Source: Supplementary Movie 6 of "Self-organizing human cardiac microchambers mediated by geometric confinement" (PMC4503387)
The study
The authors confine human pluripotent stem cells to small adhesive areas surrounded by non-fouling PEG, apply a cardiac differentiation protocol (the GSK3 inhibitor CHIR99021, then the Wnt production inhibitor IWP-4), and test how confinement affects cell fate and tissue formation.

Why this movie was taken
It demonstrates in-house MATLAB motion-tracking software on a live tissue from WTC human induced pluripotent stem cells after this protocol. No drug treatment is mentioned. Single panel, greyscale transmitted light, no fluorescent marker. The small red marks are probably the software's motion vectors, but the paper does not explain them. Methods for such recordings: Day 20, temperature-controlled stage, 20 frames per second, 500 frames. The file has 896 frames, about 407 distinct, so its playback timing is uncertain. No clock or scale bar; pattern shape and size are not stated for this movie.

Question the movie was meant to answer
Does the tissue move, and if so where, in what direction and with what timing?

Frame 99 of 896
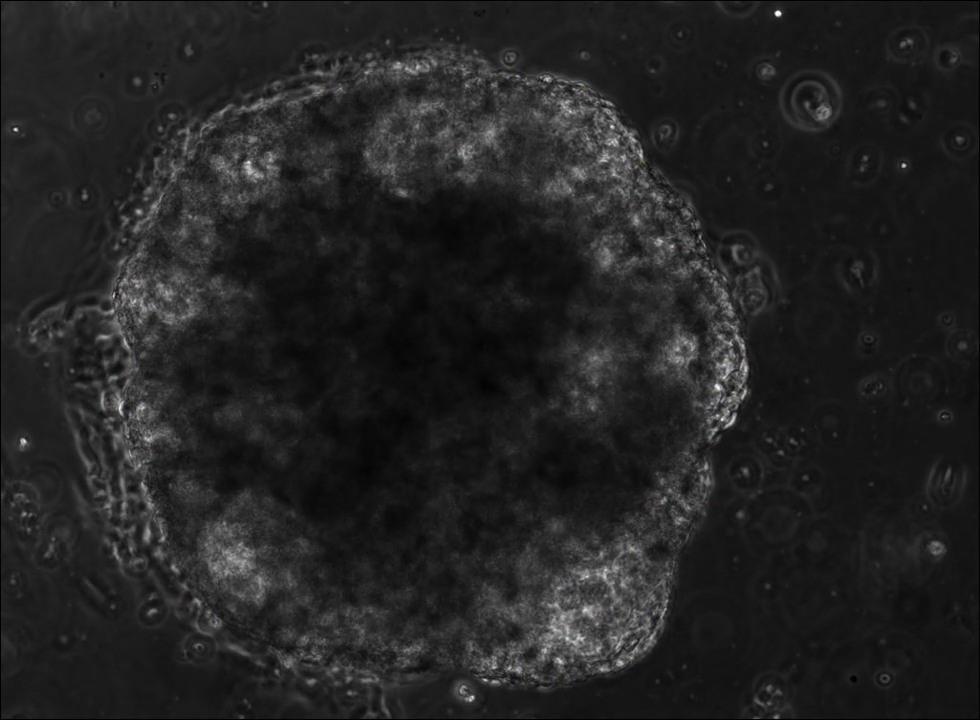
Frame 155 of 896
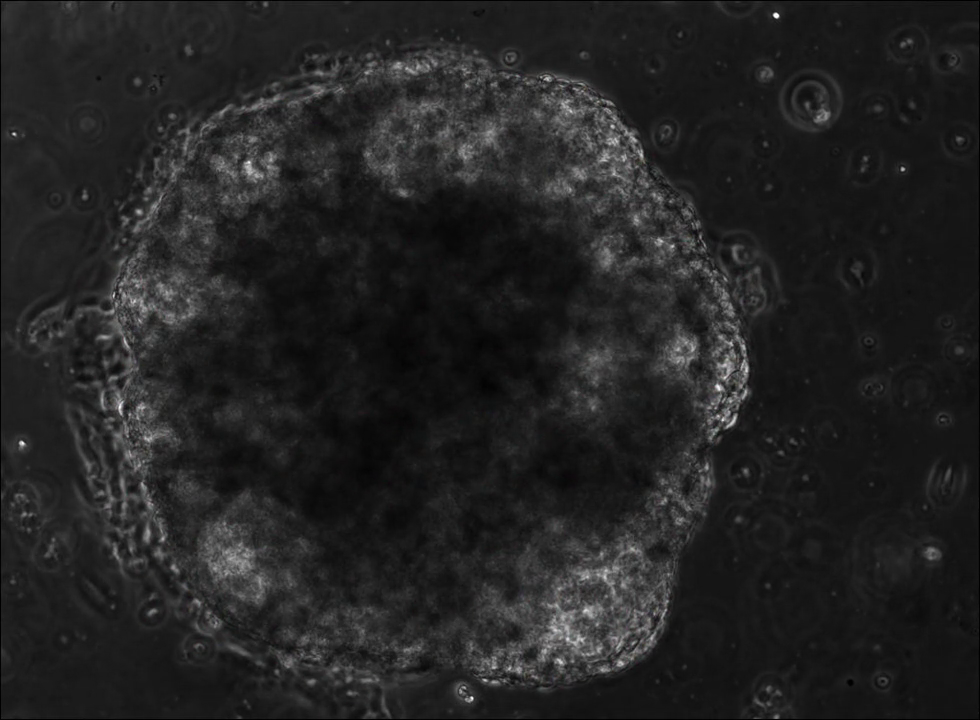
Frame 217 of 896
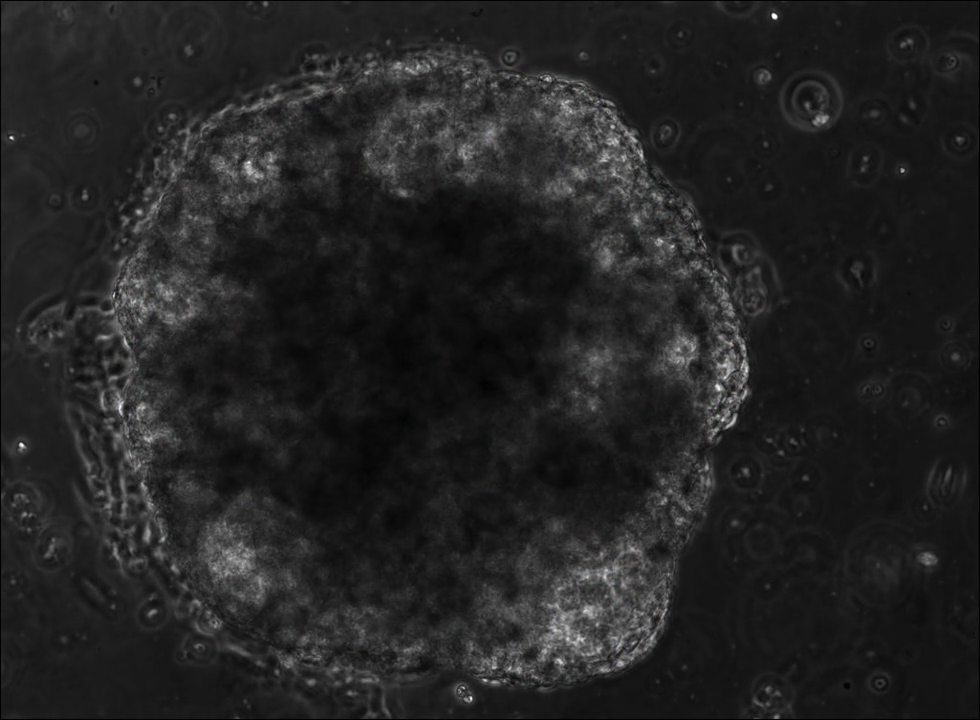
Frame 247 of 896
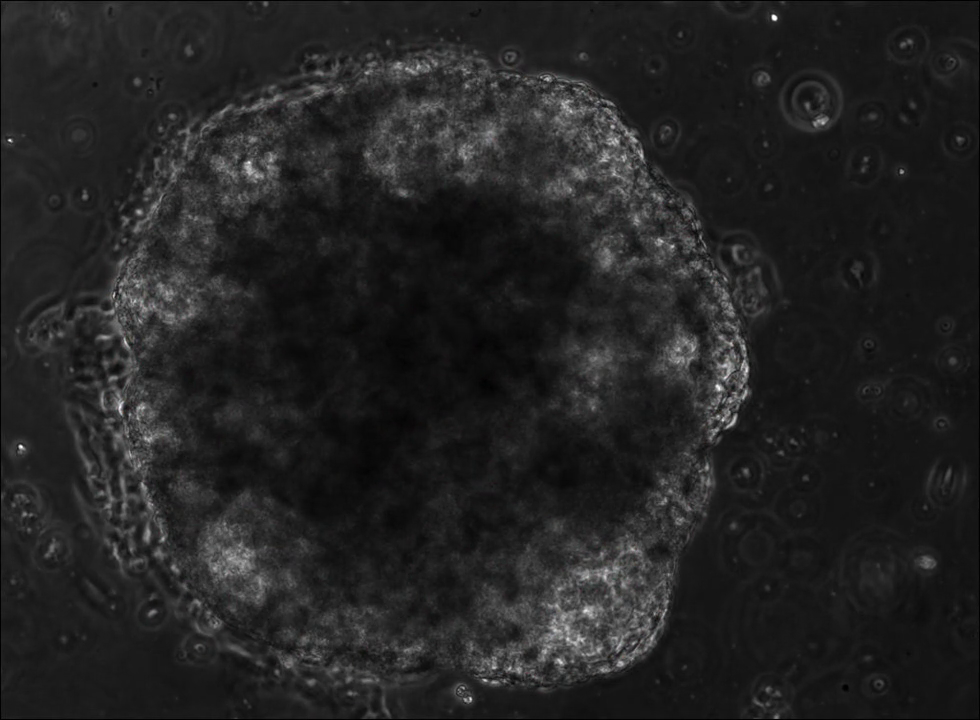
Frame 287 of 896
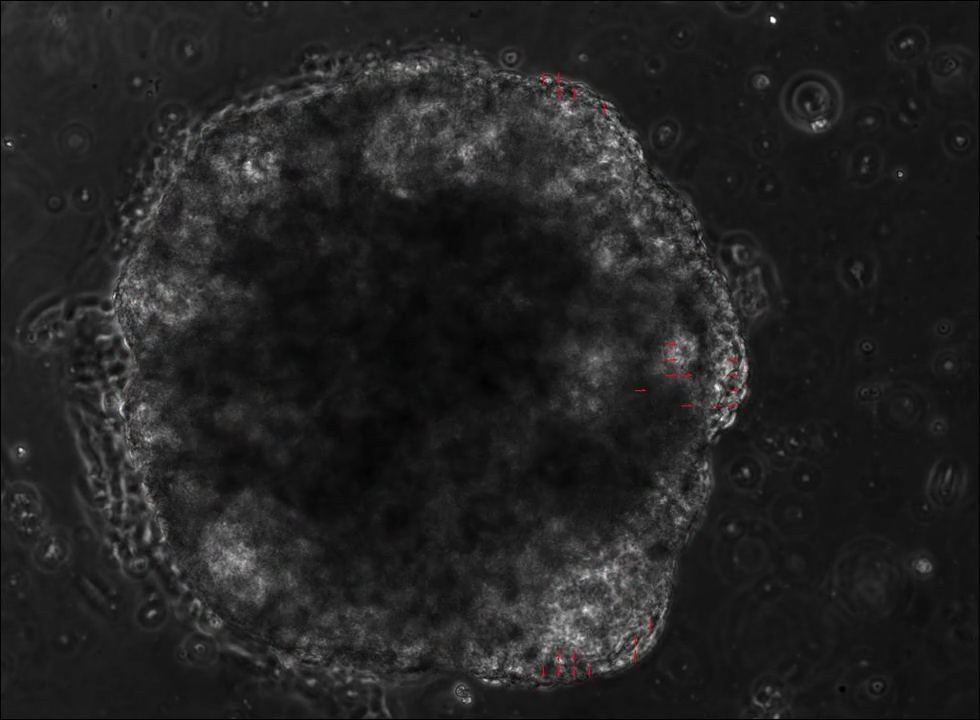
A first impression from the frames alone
Each beat moves free particles outside the tissue and then lets them return. Seen: on the kymograph line, in open medium beside the shoulder, the trace of a slowly drifting particle is interrupted for about 15 frames near most beats (about 73-88, 163-179, 269-285, 551-566, 643-658, 736-752, 831-846). Early beats brighten the trace and late beats dim it, as expected if a particle drifting across the line is pushed the same way each time. Neighbouring stationary traces show no such interruption, so a shift of the whole picture is unlikely. The earlier notes also record three particles drawn toward the tissue and returning in all nine beats. Established knowledge: slow viscous flow returns particles when the boundary returns, and a thin elastic matrix would do the same. Inference: the beating tissue stirs its medium or pulls on an unseen matrix or cell film extending past the pattern edge over the PEG. If it is matrix, part of the mechanical load lies outside the visible tissue.

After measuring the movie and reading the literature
Beating heart tissue rocks the surrounding fluid
In one lab-grown human heart tissue, each of nine beats drew loose particles beside its strongly moving flank several micrometres toward it and then let them go almost all the way back, while most particles stuck to the dish among them hardly moved, which fits liquid being rocked back and forth better than a hidden film being pulled.

What cannot be tested here comes first: particle heights are unknown, beating was not stopped, matrix was not stained or digested, and only one tissue with a moving outer edge was filmed. The cause is therefore inferred.

What is seen is firm. The WTC tissue beats nine times. On its strongly moving right side, 18 of 18 drifting particle tracks moved toward it at the beat, median 3.69 px or about 3.5 um. Non-drifting tracks among them moved a median 0.07 px, with 0 of 26 above 0.7 px. Between beats the drifting particles showed only 0.26 px. The shift is visible in frames without arrows. On the left, where the edge moves little, 4 of 9 drifting tracks exceeded 0.7 px and direction was mixed.

Fluid or hidden matrix? Fluid fits better. Particles continue their background drift across beats, most fixed neighbours stay put, and an adherent object by the flank moves about 0.02 px. Near and far particles follow the edge in time. One particle off the shoulder lost amplitude from 7.34 to 1.30 px over nine beats while two edge points held theirs, and its defocus ring widened; settling toward the floor is the likely reading, from one particle.

Three results soften this. Six of 26 fixed tracks moved more than 0.2 px, mostly inward, one in all nine beats; drag on anchored debris or a weak local attachment would both do that. Second, return is not shown to be complete: 9% of the pull remained at first (14 of 17 tracks, p=0.001) and 6% later (p=0.13), against 1-4% for the edge. A small net transport is possible. Third, the H9 comparison is limited. Its perimeter is still and its particles move no more in beats than between them (0.40 against 0.39 px; p=0.49), but cell line and shape differ and effects below about 0.4 px would be missed. Movie 1 has no open medium with particles.

The paper does not report this. All main figures were viewed, with Supplementary Figs 2 and 11; the heat map is blank in the medium apart from small spots by the edge. The nearest paper opened is PMC12004430, where an engineered ventricle displaces medium by contraction. What is left as new is modest: a particle-level record of one patterned tissue rocking the liquid outside it. That load lies in matrix beyond the visible edge is not supported as a general reading. Beads at known heights, with beating stopped, would settle it.

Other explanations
(1) Elastic matrix or unseen cell film over the PEG carrying load: about 6% as the general explanation. Against: drift continues across beats; 0 of 26 right-side fixed tracks exceed 0.7 px; an adherent object at (734,252) by the flank moved about 0.02 px. For: 6 of 26 fixed tracks move 0.2-0.6 px, mostly inward, one in all nine beats. Fluid drag on tall anchored debris explains this too; the two were not separated. Local strands near the edge (shoulder particle, 151,613) are not excluded.
(2) Whole-image movement or illumination change: under 1%. Fixed tracks median 0.07 px.
(3) Overlay or compression artefact: under 1% for the main result. Visible in strips; red marks beyond 30 px outside the tissue total 77 px in the whole movie.
(4) Refraction by the moving tissue: about 2%; fixed neighbours should shift too.
(5) A small net transport toward the tissue added to the rocking: about 25%, compatible with the main explanation. Residual 0.24 px per beat early (p=0.001), 0.17 px later (p=0.13), larger than the edge's own shortfall. My first version called this indistinguishable from zero; that was too strong.

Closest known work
PMC12004430 (passages opened) is nearest: hiPSC cardiomyocytes on a hemispherical PDMS membrane displace the medium inside it, 6.7-13.8 nL per beat; it cites Tanaka 2007 and says spheroids, organoids and engineered heart tissue cannot generate pulsatile flow. Same: contraction displaces medium. Differs: engineered chamber with measured volume; here a free tissue rocks the fluid outside it. PMC5618030 (passages opened): video tracking of beating cardiac organoids; returned passages do not discuss surrounding fluid. PMC10428620 and PMC3357596: abstract openings only. LEFT AS NEW: particle-by-particle record of this rocking outside one patterned microchamber, with fixed neighbours as controls. The physics is not new.

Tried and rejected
Grid tracking of the whole field gave false motion in blank background; dropped. The first particle pass used fixed patches; replaced by per-beat detection. The claim of full return from a check was withdrawn because its baseline forces zero; replaced by checks. The shoulder particle was re-measured by another method on frames without red marks in its window; the fall persisted. In a check the row labelled fixed 734,252 locked onto another spot near (786,301) and is not used for that object. H9 inward bias (70% of 71 particle-beats) was tested against two pseudo-beat sets and did not stand out. No decay law was fitted, heights being unknown.

